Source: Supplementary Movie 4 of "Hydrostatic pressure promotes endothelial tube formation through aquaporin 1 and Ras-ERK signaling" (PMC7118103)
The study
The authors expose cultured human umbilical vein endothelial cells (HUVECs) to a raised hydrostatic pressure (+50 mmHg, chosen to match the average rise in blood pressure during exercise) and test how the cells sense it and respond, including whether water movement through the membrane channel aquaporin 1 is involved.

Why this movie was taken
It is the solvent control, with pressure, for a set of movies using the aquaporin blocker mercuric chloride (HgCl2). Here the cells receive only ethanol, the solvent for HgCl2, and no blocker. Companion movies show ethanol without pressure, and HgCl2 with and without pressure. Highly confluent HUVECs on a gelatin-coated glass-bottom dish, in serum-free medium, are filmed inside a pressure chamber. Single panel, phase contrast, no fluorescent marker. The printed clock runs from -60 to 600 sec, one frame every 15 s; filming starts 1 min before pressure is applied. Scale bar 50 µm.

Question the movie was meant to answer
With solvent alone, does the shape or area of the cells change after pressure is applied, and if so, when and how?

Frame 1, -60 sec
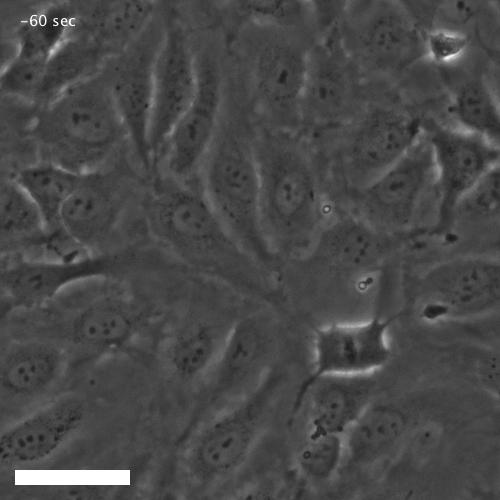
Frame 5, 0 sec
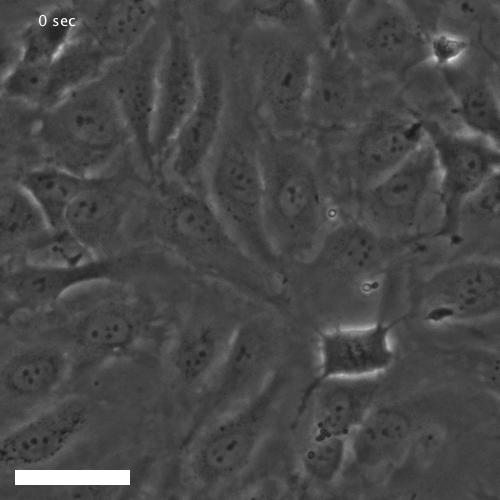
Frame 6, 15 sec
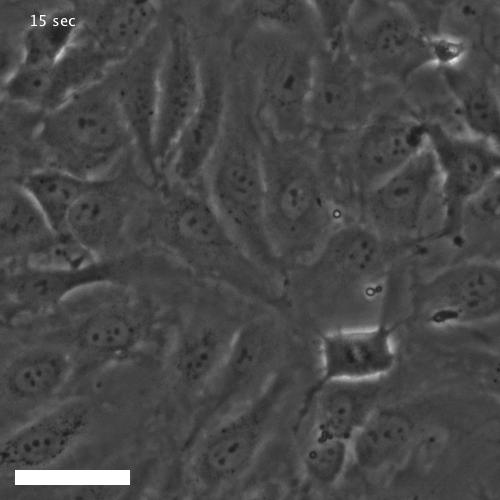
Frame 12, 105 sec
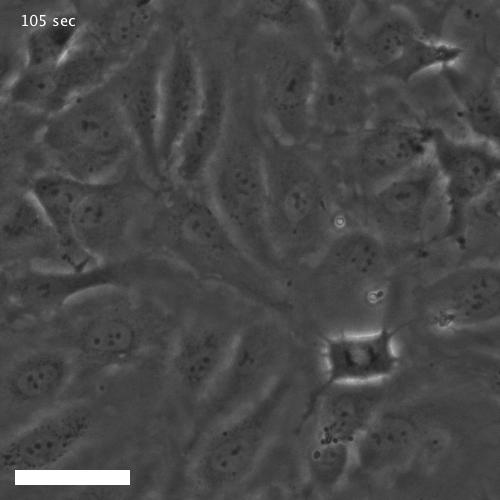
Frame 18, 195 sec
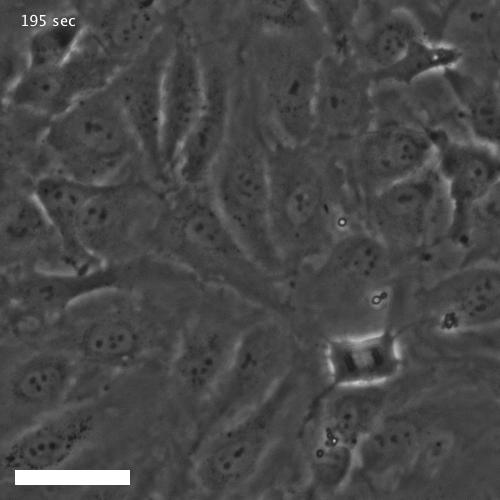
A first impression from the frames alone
A tall, compact cell turns into a dark spindle, starting within a frame or two of pressure onset. This cell holds a compact, strongly refractile form through the baseline minute. From about 15 to 60 s it loses part of its halo while a strip of cytoplasm beside it darkens, and by 165 s it is a sharp-edged spindle that stays so to the end. The spindle survives the return of focus, so it is not only a focus effect. It is the fastest interphase shape change in the movie and the one closest to pressure onset. A tall, weakly anchored cell could be more sensitive to a pressure step than flat cells, through volume loss, cortical relaxation or release of adhesions. This is inference from one cell.

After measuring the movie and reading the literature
One tall cell slumps as pressure is applied
In one film, one tall, compact blood-vessel cell began to lose its bright halo within about 15 seconds of a pressure step and became a dark spindle, but it is a single cell that was already changing slightly, the step also jolted the chamber, and the two other compact cells seen under pressure did not do the same.

What cannot be tested comes first. Showing that pressure did this needs sham pump strokes, repeated steps, more such cells and height measurements; none exists here. The repeat test that could be made went against a general rule: of three compact, bright cells seen under pressure, one slumped. The dividing cell in the same film and a compact cell in the pressure-only film did not.

What is seen is one cell. Over the baseline minute its halo sum is steady to about 1%. From frame 6 (15 s) it falls, losing about a quarter by 75 s and nearly a third by 120 s. A broken-line fit puts the bend at frame 5.0, and the strip of cytoplasm beside it darkens from the same point, within a frame. The central gap between its halos narrows from about 29 to 19 pixels, its right side is vacated and the left strip darkens. The spindle keeps narrowing to the last frame.

Focus does not explain it: at frame 6 the picture sharpened and two other halos brightened as this one dimmed, and with focus matched this cell still changes most in the field. Blur in frames 10-15 inflates the fade.

Several measurements go the other way. The cell was not at rest: its right part and texture were changing before time zero, and its tip crept, speeding up only from 0.6 to 1.0 pixel per frame. The gap does not narrow at the left end of the body and was already falling at the right. Halo area partly recovers later.

Pressurising also jolts the dish. The field jumps about 3 pixels at frame 6, and in the mercury-plus-pressure film a loose particle is displaced between the same frames. The chamber is pump-driven. A loosely held cell could respond to that push.

Among measured objects, none of 32 in unpressured films fell over 30%, but one reached 29.7%, and the cut-off was set afterwards.

Already established: in this condition traced cells shrink to about 95% of area at one minute and 85% by five to ten, attributed to aquaporin water loss. Volume changes within seconds of pressure are known in other cells. What is left as new is a single-cell description.

My inference: about 50% that the pressurisation event triggered it, split evenly between pressure and jolt, and about 40% coincidence. Cause and mechanism are untested.

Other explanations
1. Spontaneous respreading or movement coinciding with onset: about 40%. For: change before 0 s; halo falls of 25.6% and 29.7% in unpressured Movie 3. Against: abrupt bend at frame 5. Test needed: sham steps; not available.
2. Jolt or medium flow from the pump moves a loosely held cell: about 25%. For: field jumps 2.4 px in y and 1.8 px in x at f6; debris in Movie 6 is displaced between f5 and f6; pump-driven chamber. Against: change runs smoothly for 60-120 s. Test needed: pump stroke with the chamber vented; not available.
3. Pressure itself, by the paper's contraction or water loss: about 25%. For: timing, and mean area fall in this condition. Against: 1 of 3 compact cells; redistribution sideways as well as narrowing; no volume measured.
4. Focus or tilt only: about 5%. Against: opposite sign to other halos, holds at matched focus and after refocus.
5. Neighbours retracting, as sole cause: about 5%. For: adjacent tiles also change after onset.
Percentages are judgements, not computed.

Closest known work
Nearest opened: PMC7118103 (source; passages and figures). Same condition and onset: mean area loss of traced cells. Left as new: only the single-cell description of a compact cell becoming a spindle, n = 1, cause unknown.
PMC9251841 (opened, passages): cyclic 100 mbar pressure changes cell volume within seconds, reversibly, about 6.7% increase; different cells, cyclic stimulus, opposite direction, no lasting shape switch seen in the passages.
PMC12370293 (opened, passages): after 1 h, low shear with pressure gives smaller endothelial area than low shear alone; no seconds-scale event in the passages.
PMC9463647 (opened, passages): slow actomyosin contraction of heart cells at 5-20 MPa, far higher pressure.
PMC7463699 (abstract only): mass redistribution in fibroblasts as they spread without pressure, the ordinary process this may be.
The source's ref. 30 on actomyosin-dependent contraction under pressure was not found in the open search and is unread; it may be closer.

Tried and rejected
Focus as sole cause (opposite sign to other halos; matched-focus comparison). Registration error (re-registered on adjacent nucleus; bend unchanged). Duplicate frames (none). Halo-step search for repeats in six movies (mean of the five frames up to a time vs the mean of frames 60-105 s after it): no second cell beyond 30%, only moving debris; it excludes objects touching the frame edge, so the Movie 2 compact cell was judged by eye. The halo measure does follow a known change (region around the dividing cell 84 to 206). Second dark patch at (125,400): dark pixels 157 to 228 at f6 but confounded by focus. A general 'tall cells are more sensitive' claim was dropped: 1 of 3.

